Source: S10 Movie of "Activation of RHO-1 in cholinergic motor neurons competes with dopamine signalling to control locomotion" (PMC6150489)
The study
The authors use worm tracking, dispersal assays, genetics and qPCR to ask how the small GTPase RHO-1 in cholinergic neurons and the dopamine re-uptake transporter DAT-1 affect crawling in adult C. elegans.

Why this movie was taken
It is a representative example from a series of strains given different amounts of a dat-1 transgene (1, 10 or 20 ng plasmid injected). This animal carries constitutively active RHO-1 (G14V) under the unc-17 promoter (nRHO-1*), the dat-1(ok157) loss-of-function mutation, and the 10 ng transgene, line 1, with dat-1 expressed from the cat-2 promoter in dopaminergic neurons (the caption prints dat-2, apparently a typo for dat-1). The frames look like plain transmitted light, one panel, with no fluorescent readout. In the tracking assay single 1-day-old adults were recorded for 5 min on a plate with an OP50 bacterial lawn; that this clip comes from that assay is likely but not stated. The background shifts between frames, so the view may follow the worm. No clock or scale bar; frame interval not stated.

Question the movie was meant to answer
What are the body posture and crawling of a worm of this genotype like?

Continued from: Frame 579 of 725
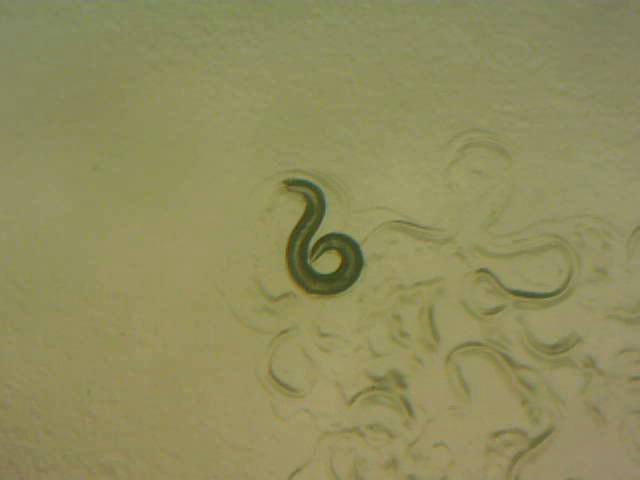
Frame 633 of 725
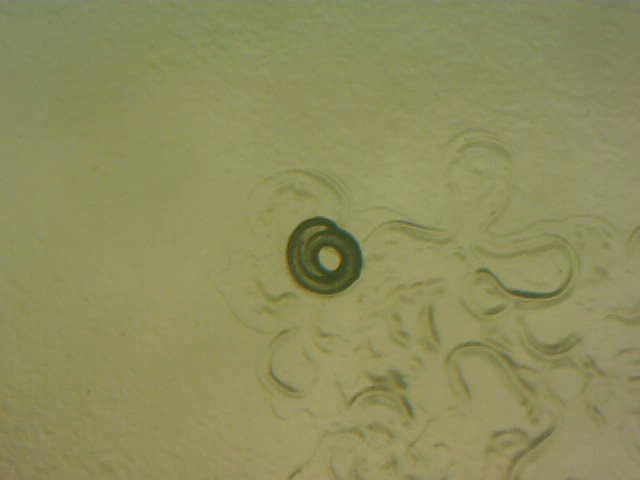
The worm ends its reversal wave by coiling almost its whole body to one side, so the opposing bend that had kept it S-shaped is gone. Early on, backward sliding continues: the head withdraws, leaving its old outline on the agar, while the tail is driven on around the inner face of the ring and narrows the central gap. The head hook straightens, then the head bends toward the coil. Its tip briefly flexes outward before it settles against the ring's outer face, and the tight spiral then barely changes.

Muscles along one side are probably contracted together from head to tail, with cholinergic excitation of that side outweighing any drive to the other. The probable vulval bump lies on the coil's outer face, so this side is probably dorsal. Active RHO-1 could favour such a coil, although self-contact also guides both ends and may stall backward thrust. Normal worms turn deeply after long reversals too, but those deep turns are usually ventral (PMC5030097), so a dorsal coil of more than one full turn is unusual. The companion clip of active RHO-1 with normal dat-1 also shows coils this tight, which fits a transgene that has restored re-uptake.

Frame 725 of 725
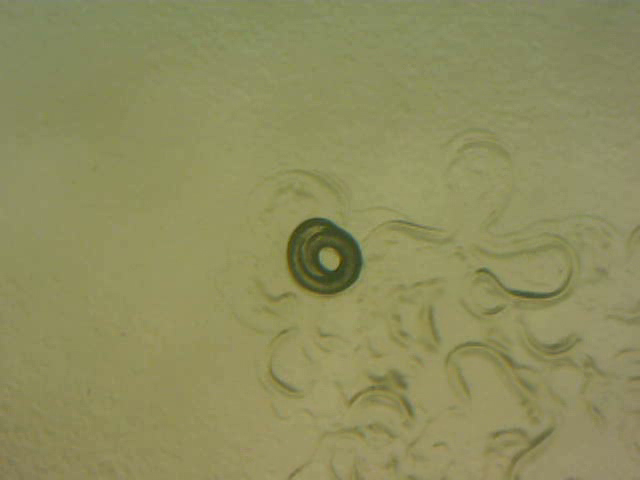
The worm stays locked in its spiral to the end of the movie: the coil keeps its size, its central gap and its place on the agar, with no visible forward or backward sliding. Only the head tip stirs. It lifts slightly away from the coil about a quarter of the way through, then flexes outward more strongly later, forming a small point, and each time returns to lie almost flush against the ring.

The head's muscles and motor neurons therefore remain active, so the worm is not paralysed, but these flexions do not spread backward as the earlier exit bend did. Cholinergic drive to inner-side muscles probably still outweighs relaxation along the body. Self-contact and the surface film could also help hold the coil, and a behavioural pause is possible.

This sustained coil is stronger evidence for excessive bending than the earlier turns, and fits active RHO-1 increasing acetylcholine release. The worm can crawl and alternate bends both ways, yet it mostly folds in place. In the companion clips, active RHO-1 alone and the 20 ng transgene line are about as tightly folded, whereas the uninjected double mutant and the 1 ng line crawl in open waves. The 10 ng transgene therefore appears to have restored enough re-uptake to bring coiling back, judged from one animal per strain.

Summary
Cholinergic motor neurons excite one side of the body wall while GABAergic inhibition relaxes the other. Alternating bends travel along the body and push against the agar. Active RHO-1 raises acetylcholine release (PMC3046162). DAT-1 clears dopamine; in other work dopamine acts through DOP-3 to restrain NCA channels, which Rho activates, and active Rho in cholinergic neurons makes worms loopy and slow (PMC5638609).

The worm begins deeply bent, creeps forward (frames 1–35), then closes its head into a loop (131) and a spiral (181). Its head crosses the body (211), bends to the opposite side (233–247), and the worm crawls forward as an S, fastest at 301–317 and halting before 355. A reversal is under way by 381: the tail meets the midbody (417), widens the loop (451), slides free (525), and bends the other way (543). That bend becomes a posterior ring (579), then a nearly whole-body coil (633) held to 725 with only the head tip moving.

The final coil lies over the place where the midbody U began, so the body's centre ends less than a tenth of a body length from its start.

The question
The movie answers the descriptive question clearly for this one animal. Its posture is deeply bent and repeatedly coiled (1, 181, 451, 725). Crawling is slow and inefficient but coordinated: it alternates bends forward (233–301) and backward (525–543), reverses, and is not paralysed.

The companion clips show what this means. Taking the worm's end-to-end span as a fraction of its length, the median is about 0.8 in wild type, 0.4 with active RHO-1 alone, 0.7 when dat-1 is also lost, 0.7 with 1 ng transgene, 0.45 here at 10 ng and 0.4 at 20 ng. Losing DAT-1 therefore opens the posture of active RHO-1 worms, and enough dat-1 in dopaminergic neurons brings coiling back. The coiling here is evidence that the transgene works, not that it fails. A reasonable guess is that excess dopamine left by DAT-1 loss opposes the RHO-1 effect. Each strain is represented by one animal, and no clip reports dopamine or acetylcholine. Absolute speed cannot be measured without a scale or clock.

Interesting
1. The worm coils to both sides: the final coil (633–725) curves opposite to the earlier spiral (181). A small bump just behind mid-body, probably the vulva, lies on the outside of the final coil, so that coil is probably dorsal and the earlier spiral ventral. Spontaneous deep turns of normal worms, both omega and delta, are ventral (PMC5030097), so a dorsal coil suggests excess drive to both muscle sets. The opposite curvature is clear, the dorsal assignment moderately confident, the mechanism a guess. Score coil side against the vulva in many animals and image calcium in both muscle sets.

2. The head tip flexes outward twice within the locked coil (by 725), but the bend does not spread. Head and body control may have uncoupled, or self-contact may block the wave. Confidence in the observation is good, in the cause low. Image motor neuron calcium and compare agar with liquid, where the surface film cannot hold the coil.

3. The long reversal ends in a coil instead of a new forward run (381–725). Excess excitation through A-type neurons might impair the return to forward crawling. This is one event, so confidence is low. Count reversal outcomes across genotypes and transgene doses, and express active RHO-1 in A-type or B-type neurons separately.

